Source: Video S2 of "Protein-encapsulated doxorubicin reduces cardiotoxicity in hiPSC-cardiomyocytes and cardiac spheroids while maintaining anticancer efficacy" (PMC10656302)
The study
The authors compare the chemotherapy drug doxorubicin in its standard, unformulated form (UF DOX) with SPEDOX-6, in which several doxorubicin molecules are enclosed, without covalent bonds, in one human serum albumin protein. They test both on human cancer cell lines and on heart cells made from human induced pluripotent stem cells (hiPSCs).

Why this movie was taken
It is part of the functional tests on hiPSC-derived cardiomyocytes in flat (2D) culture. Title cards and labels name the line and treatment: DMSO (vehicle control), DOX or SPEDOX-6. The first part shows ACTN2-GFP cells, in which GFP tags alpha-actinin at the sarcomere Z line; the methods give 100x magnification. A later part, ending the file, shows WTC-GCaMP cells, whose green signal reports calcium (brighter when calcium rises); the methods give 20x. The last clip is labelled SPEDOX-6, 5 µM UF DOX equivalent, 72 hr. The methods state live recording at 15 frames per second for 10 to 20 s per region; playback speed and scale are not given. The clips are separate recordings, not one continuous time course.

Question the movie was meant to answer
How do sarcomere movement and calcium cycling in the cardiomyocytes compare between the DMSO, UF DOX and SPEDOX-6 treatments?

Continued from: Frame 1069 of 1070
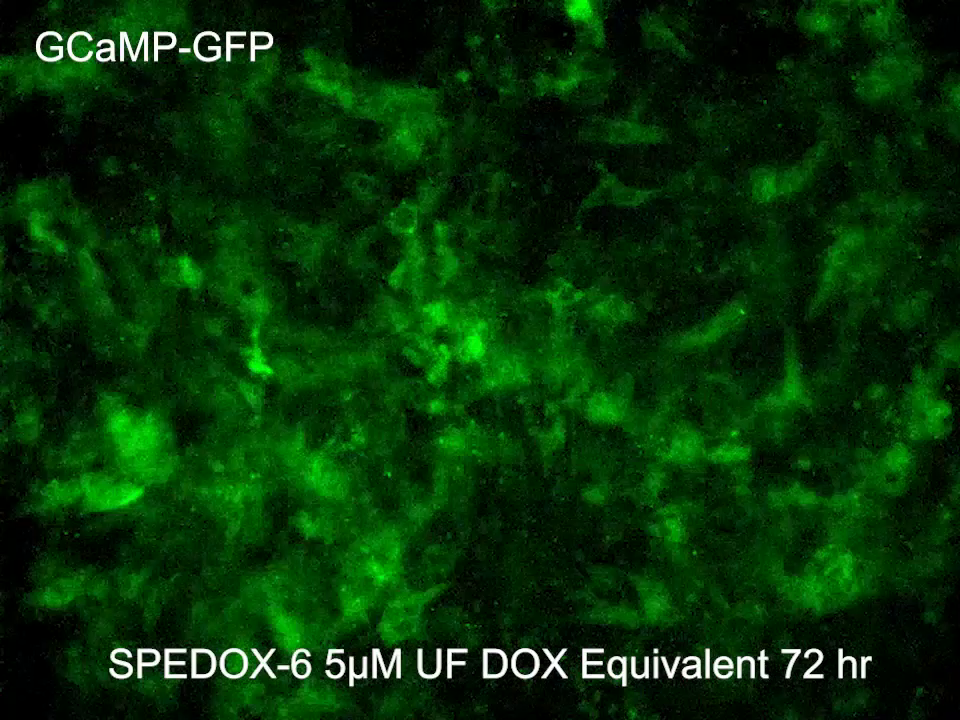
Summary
Cardiomyocytes couple calcium release to shortening of sarcomeres joined in series; gap junctions can carry excitation between cells. Playback speed is unknown, so times are frame numbers; each clip lasts about 150 frames.

ACTN2-GFP shows vehicle-treated myofibrils that contract from frame 103 and again from 175, with Z lines about 5% closer together, and relax by 207. After 72 hours in unformulated doxorubicin, striated bundles sit beside scattered puncta (238), and weak contractions recur (peaks 281 and 367). SPEDOX-6-treated cells keep long striated myofibrils (388) that contract from 433 and from 511, with Z lines about 3% closer; the clip ends in relaxation (535).

GCaMP then reports calcium. The vehicle sheet fires three times (645, 689, 731), each beat spreading from the upper right to the lower left. The doxorubicin culture has many rounded bodies and no shared beat, but around ten cells fire alone (773–919). The SPEDOX-6 sheet clears one transient, fires near 988 and again near 1066, also from the upper right to the lower left.

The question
The movie answers in direction. Contractions recur in all three ACTN2-GFP fields, but typical points move nearly one sarcomere length with DMSO, about a third with SPEDOX-6 and less than a tenth with unformulated doxorubicin. Coordinated calcium cycling is present with DMSO (645–757) and SPEDOX-6 (988–1069), and replaced by isolated, unsynchronised transients with unformulated doxorubicin. SPEDOX-6 therefore lies between the two in movement and close to vehicle in coordination.

The size of the protection is uncertain. With one field per treatment, geometry, anchorage, plating and exposure could account for part of each difference. Beat interval is no guide: it is about 72 (DMSO), 86 (doxorubicin) and 78 frames (SPEDOX-6) in the sarcomere clips, but 43 (DMSO) and 78 (SPEDOX-6) in the calcium clips, so the two vehicle cultures differ as much as the treatments do. The movie also cannot show why albumin packaging would help, or whether equal drug reached the cells; in mice, other work reports less free doxorubicin in the heart with SPEDOX-6 (PMC11899045).

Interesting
1. The lower-left cells fire last in both the vehicle and the SPEDOX-6 calcium sheets, and most of the field is recruited within about 8 frames with DMSO and 5 with SPEDOX-6. The late firing is therefore probably ordinary conduction from a pacemaker beyond the upper right, and there is no sign that SPEDOX-6 slows it. Confidence in the order is high, in the comparison of speed low. Fast voltage mapping under pacing, with connexin-43 staining, would test it.

2. Around ten cells in the doxorubicin culture fire alone, some repeatedly: one site about every 45 frames, near the vehicle's 43, and a spindle-shaped cell at 847 and 915. Pacemaking and calcium release may outlast coupling, or some of these cells may be non-myocytes. Confidence in the signals is high, in their identity low. Troponin and connexin-43 staining after imaging, and field stimulation and caffeine on the silent cells, would separate the possibilities.

3. In the doxorubicin sarcomere field, regular Z-line rows barely move while puncta along part of the margin shift up to half a sarcomere in each beat (281, 367). Ordered striations may therefore not guarantee strong contraction, or the bundle may be held by stiff attachments. Confidence in the pattern is moderate, in its cause low. Traction force and calcium measured in the same cells, followed from before dosing, would distinguish these.

